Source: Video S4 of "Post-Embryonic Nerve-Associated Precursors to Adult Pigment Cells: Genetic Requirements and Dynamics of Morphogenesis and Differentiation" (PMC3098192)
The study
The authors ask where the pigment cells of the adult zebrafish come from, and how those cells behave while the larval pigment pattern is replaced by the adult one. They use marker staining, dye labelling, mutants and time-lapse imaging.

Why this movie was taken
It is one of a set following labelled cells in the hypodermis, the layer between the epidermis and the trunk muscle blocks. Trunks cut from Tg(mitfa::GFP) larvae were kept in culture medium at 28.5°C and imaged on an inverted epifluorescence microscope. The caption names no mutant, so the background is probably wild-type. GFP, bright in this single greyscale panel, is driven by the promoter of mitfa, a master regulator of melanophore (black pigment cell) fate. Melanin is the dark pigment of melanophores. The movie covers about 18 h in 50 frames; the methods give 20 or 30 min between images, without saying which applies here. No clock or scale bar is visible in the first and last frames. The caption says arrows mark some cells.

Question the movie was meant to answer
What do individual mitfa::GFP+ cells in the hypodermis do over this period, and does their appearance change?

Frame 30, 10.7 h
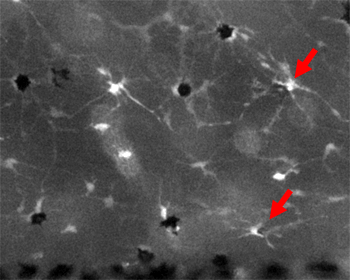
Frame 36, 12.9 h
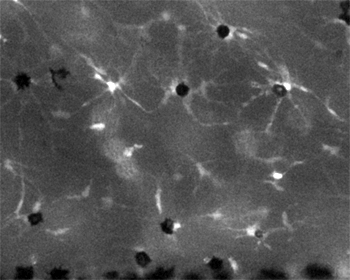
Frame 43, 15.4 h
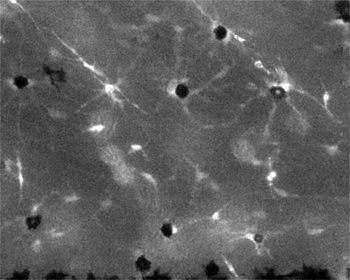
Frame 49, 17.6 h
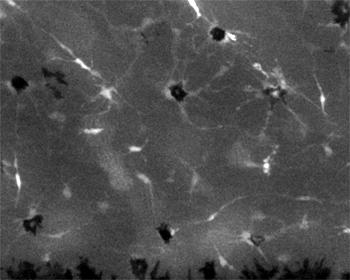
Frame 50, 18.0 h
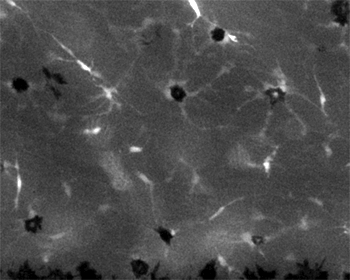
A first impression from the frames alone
Beaded thread repeatedly joins a melanophore-attached GFP+ cell to a neighbour, which later leaves. The frames show a bright body against the pigment that puts out a short row of beads at 13.6 h, is compact at 14.3 h, sends several beads along a thin line toward the neighbour at 14.7 h, and is compact again by 15.4 h. The neighbour's own process lies on the same line. The neighbour then builds a long process on its far side and by 18.0 h is a spindle moving away without that link. Zebrafish pigment cells are known from other work to use vesicle-bearing projections (airinemes). My inference is a brief contact or vesicle transfer followed by repulsion. A beaded retraction fibre or chance overlap is also possible.

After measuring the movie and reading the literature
Beaded arm between two pigment-cell precursors
In one pair of zebrafish pigment-cell precursors a thin, lumpy line lay between the cells for about seven hours before one of them moved off, which looks more like ordinary probing arms than a delivered signal, although the film cannot show whether the cells touched.

What cannot be tested comes first. This is one pair of cells, one departure, one movie, filmed in a single plane every 22 min with GFP in the cytoplasm. Contact in depth, transfer of membrane and the cause of departure are out of reach.

What is seen is a thin line between a bright mitfa::GFP+ body beside a melanophore and a second precursor some 40 pixels away. It is brighter than a parallel corridor in 19 of 19 frames 31-49. Against random lines in the same frame its mean brightness is not exceptional, but its continuity is. It is thus present about 2.6 h before the reported start, and repeated joining is not supported, although weak frames could hide short gaps. Before the bright body settled there, no clear continuous line is found. Beads on it clearly exceed the off-axis null in 4 of 6 frames 37-42. The strongest lies 24-27 pixels from the neighbour in 5 of those 6, so there is no steady travel toward it, but a fast transfer could be missed.

One result went against my first reading. I had assigned the thread to the neighbour. The line is brighter near the neighbour in 6 of 7 frames 31-37, but brighter near the bright body in 7 of 7 frames 38-44. Both cells may contribute.

By eye the bright body is a wandering cell that passed beneath the pigment twice before lodging there. After drift correction the neighbour's body stays in place until the last interval, about 3.3 h after the brightest beads. Its far process grows earlier, from about frames 41-44. This order fits repulsion no better than ordinary migration.

Beading is not special to this site: another cell in this movie, away from any melanophore, shows it, as do cells in V15 and V7. V14 shows linked cells that part. The full sequence was seen in 0 of 5 other movies.

The source paper's Figure 7C legend already describes a cell that interacts with a neighbour, extends a process and moves. Figure 9 plots origins and fates, not contacts. Airinemes, the proposed parallel, are fast, meandering and rare in melanophores.

I conclude that ordinary, partly beaded probing processes explain this best (about 0.65). What is left as new is one long-lasting beaded line beside a melanophore, whose meaning is unknown.

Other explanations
1. Pure projection overlap without touching (about 0.13). For: single plane; thread end lies about 5 px above B's lobe in frames 38-39. Against: they almost meet in 41-42.
2. Contact that biases N to leave, as contact inhibition would (about 0.08). For: N's far process grows in the hours after the brightest beads and it leaves on that side. Against: n = 1; body movement begins 3.3 h after frame 41; such cells migrate widely (V5 caption). Untestable here.
3. Vesicle transfer or airineme (about 0.04). For: beaded line, brighter near B in 7 of 7 frames 38-44. Against: no steady bead travel; published airinemes are fast, meandering, mainly from xanthoblasts and rare in melanophore-lineage cells; this line is nearly straight and seen for about 7 h. At 22 min per frame a fast transfer could be missed.
4. Degenerating or blebbing B (about 0.10, may coexist). For: B is round, saturated and lobed; cells die by fragmentation in Fig 7E and V15. Against: lobe still extends and retracts to frame 49; no debris seen.
5. Post-mitotic bridge: disfavoured, B and N reach the site separately by eye.

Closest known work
Nearest opened: PMC3098192 (source). Same cells; Fig 7C has interaction with a neighbour, then a process, then movement. Left as new: only that in 1 pair the linking line was beaded and lasted about 7 h beside a melanophore.
PMC4764569 (opened in passages): airinemes from aox5+ xanthoblasts, vesicles about 1.7 um, 5 min frames; rare in melanophores. Differs in source cell, speed and path.
PMC7479939 (opened in passages): macrophages drag airineme vesicles. No carrier is visible here.
PMC4853480 (opened in passages): xanthophores probe each other with filopodia; melanophores contact each other with long protrusions. No beads or departure.
Abstract only: PMC7617726 and PMC9023195 (migrasomes on retraction fibres), PMC5988567 (contact inhibition in neural crest). Leads, not tests.

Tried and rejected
- First ridge test: its null paths detoured onto the bright bodies and scored as high as the thread, so it was invalid. Replaced by fixed corridors and 300 random lines per frame.
- Claim that the thread grows from and belongs wholly to N: withdrawn, since the B third is brighter in 7 of 7 frames 38-44 (a check hinted at this in frames 39, 41, 42).
- Pre-arrival control, frames 24-30: no clear continuous line, so the line arose around B's arrival; this leaves a part for B open.
- Brightness transfer: not measurable, both bodies saturate.
- Bead travel: none steady in frames 37-42.
- Positive control: the peak finder recovers a visible bead chain in this movie and a V15 cell.
- Literature searches found no direct match for beaded melanoblast processes; limited, not proof of absence.

